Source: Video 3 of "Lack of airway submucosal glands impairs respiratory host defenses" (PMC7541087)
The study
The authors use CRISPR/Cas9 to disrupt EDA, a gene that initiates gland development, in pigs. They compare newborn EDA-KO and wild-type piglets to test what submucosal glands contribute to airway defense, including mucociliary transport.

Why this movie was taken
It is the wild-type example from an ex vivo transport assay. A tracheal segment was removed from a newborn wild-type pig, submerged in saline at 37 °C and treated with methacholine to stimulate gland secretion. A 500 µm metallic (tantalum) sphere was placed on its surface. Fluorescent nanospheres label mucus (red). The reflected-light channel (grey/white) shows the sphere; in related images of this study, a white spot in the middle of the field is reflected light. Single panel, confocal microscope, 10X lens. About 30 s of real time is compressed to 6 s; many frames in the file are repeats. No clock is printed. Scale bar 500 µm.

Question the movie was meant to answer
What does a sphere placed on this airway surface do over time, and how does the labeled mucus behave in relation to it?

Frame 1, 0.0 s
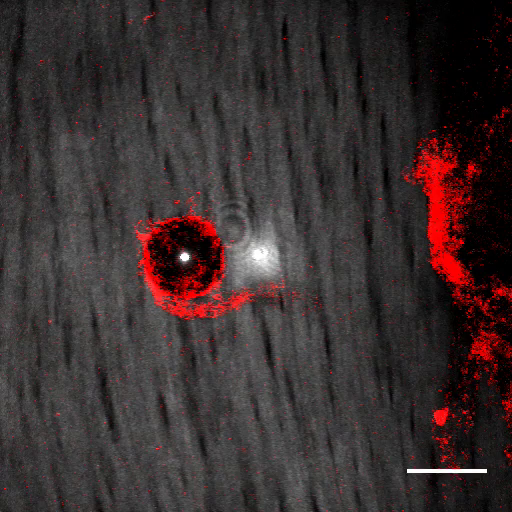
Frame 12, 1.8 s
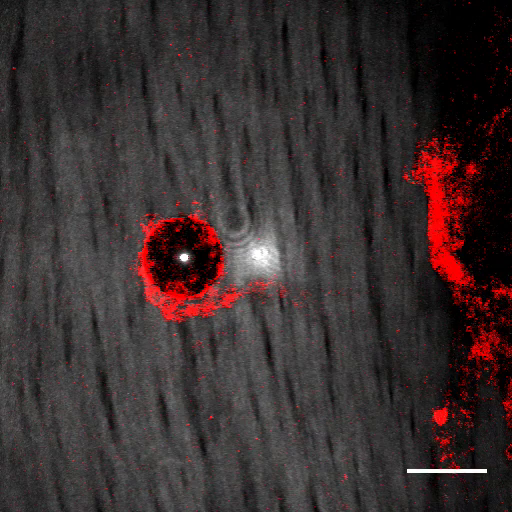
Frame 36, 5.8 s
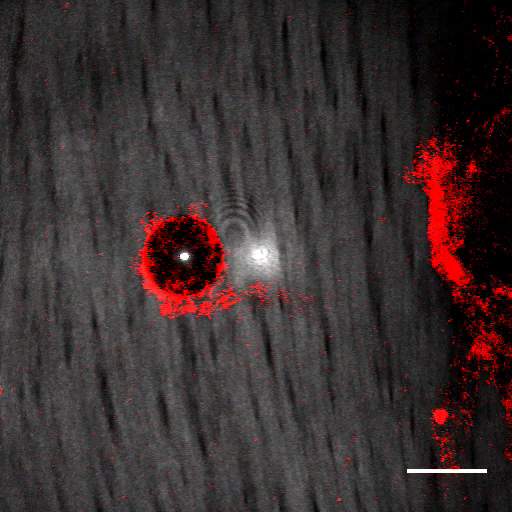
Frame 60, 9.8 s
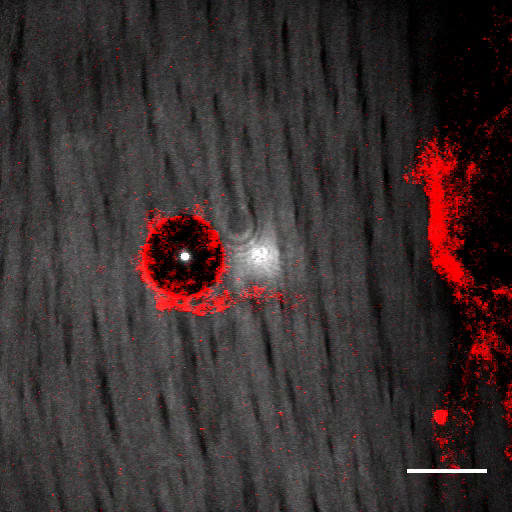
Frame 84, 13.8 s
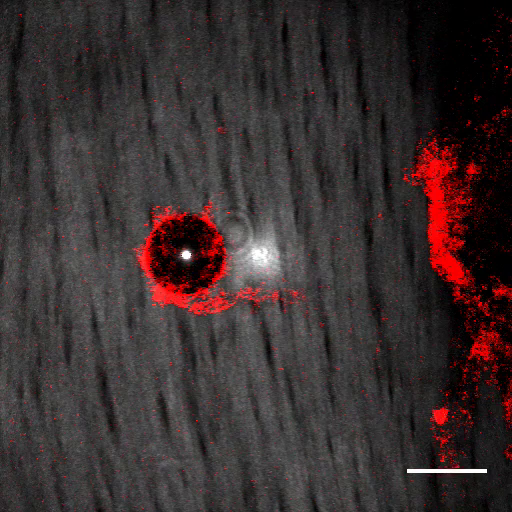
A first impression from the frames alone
The stalled load's coat rolls opposite to the later travel direction, and rolls faster as release nears. Seen: while the sphere is held, face specks roll toward the clump side, away from the later course. The roll is almost nil over several seconds early on. By the notes' estimates it then grows from about 3 degrees in 4 s, to about 10 degrees in 4 s, to about 7-9 degrees per 2 s just before the reversal. Inference: cilia push the underside in the later travel direction, so a sphere that cannot slide spins backward. The spin would then be a readout of ciliary thrust, and its rise could mean growing thrust, a softening contact, or fluid entering under the load. A coat slipping over still metal would look the same.

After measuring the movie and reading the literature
Stuck sphere's mucus coat rolls backward before release
In one movie of a mucus-coated metal sphere on a pig windpipe, the coat turned backward, paused for several seconds and turned faster again over about nine seconds until the sphere moved off, but it also turned backward during travel, and a control sphere rolled at least as fast without ever being carried away.

First, what could not be tested: whether the metal turns with its coat, whether ciliary thrust changes, and whether a second released sphere does the same. The finding rests on one event in one wild-type movie.

The coat does turn. One rigid rotation explains the face pattern from image to image (correlation 0.73-0.84 in the stall; mirrored pairs 0.26-0.37). In 16 of 19 steps before travel it turns opposite to the later course, and from 9.5 to 18.5 s it quickens from about 1 to 8 deg/s, faster than the step before in 7 of 9 steps. That agrees with the reader.

The reader's story leaves out three things. The coat was already turning at about 7 deg/s in the first step; it then slowed and paused for several seconds without the sphere leaving. Backward roll is also not a mark of being stuck: once the sphere travels, it still turns backward in 8 of 11 steps, by up to 8 deg/s, and forward roll never exceeds about 2 deg/s. And the sphere spins about the vertical axis, flipping direction as the side strand swings up the field around release.

The knockout movie is the control. Its sphere never leaves. Where its coat can be followed (40 of 110 pairs) it rolls in one direction, 29 of 37 moving pairs down-left, against 0 of 7 accepted time-shuffled pairs, at a rough 17 deg per 2 s. Fast rolling therefore does not announce release. Whether a steady climb does cannot be asked in that patchy record.

The authors already report knockout spheres spinning backward in place and credit the cilia beneath; Fig. 6D shows one. The same cause is the likeliest here: the ciliary bed outruns the load, whether the load is held or being towed. That is inference. What sets the rate is open. A loosening mucus tether is attractive because the clump shrinks and the spin flips, but the rate of clump shrinkage is unrelated to roll (rho 0.06) and the clump also shrinks during the pause. Rising thrust has no evidence at one image per second. A coat slipping over still metal remains possible: in the knockout movie grey features stay put while the coat rolls, and I cannot tell marks from reflections.

What is left as new is a rotation trace through one wild-type release. The 2019 paper on this assay could not be opened.

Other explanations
(a) Coat slips over still metal, about 25%: a coherent coat would look the same. In Video 4 grey features on the sphere barely change over 40 s late in the movie (correlation 0.68) while the coat rolls; if they are metal marks the coat slips, if static reflections they say nothing. Wild type has no persistent grey texture (0.23 falling to 0.06). (b) Growing ciliary thrust, about 10%: untested; 1 image/s cannot show beating, and the paper's beat frequencies are separate recordings at 110 frames/s. (c) The strand or clump, not the cilia under the metal, is the direct driver, about 20%: fits the spin flip at release, but the clump tests above do not support it and the KO sphere rolls without a visible strand. (d) Softening contact or fluid entering under the load: cannot be tested here. (e) Reflections or shading taken for coat, under 5%: inner 65% of the face gives the same rotation. (f) Aliasing at 1 s: unlikely for 0-8 deg steps at high correlation. The rate rivals and motor rivals overlap and do not sum to 100%.

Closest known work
PMC7541087 (source, opened) is the nearest: same backward spin in place, attributed to cilia, knockout sphere only, no rates. Left as new: the wild-type time course, roll during travel and the spin flip, in one event. PMC13018285 (opened in part): driven rollers in viscoelastic fluid slide opposite to the direction their rotation should carry them; similar mismatch of rotation and travel, no cilia. PMC13345036 (word search only): particle size and mucociliary transport in pig trachea explants; no relevant rotation hit. PMC9060506 (word search): elastic strands make CF microdisks recoil; tethering, no sphere rotation. PMC8620232 (word search): mucus threads carry particles; no sphere rotation hit. PMC5596833 (abstract only): gland bundles on piglet trachea. Fischer et al. 2019, cited for the sphere assay, was not found or opened (a guessed id failed) and may already describe this.

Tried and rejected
Roll as a sufficient sign of coming release: rejected (fast roll at 0-2 s without release; KO sphere rolls and stays). 'A sphere that cannot slide spins backward' as a sufficient account: weakened, since backward roll occurs in 8 of 11 travel steps; my first draft missed this. Lasting reversal to forward roll: rejected. Clump winding-in as the driver: rate of clump change unrelated to roll, rho 0.06. Grey marks as a test of metal rotation: none usable in wild type, ambiguous in KO. KO tracking is weak: 40 of 110 pairs pass; 37 of these move, 29 of 37 down-left. Time-shuffled partners pass in 7 attempts, none down-left, so direction is real, but the median of about 17 deg per 2 s comes from selected pairs on a 4-deg grid. Too many gaps remain to ask whether KO roll ever climbs steadily.

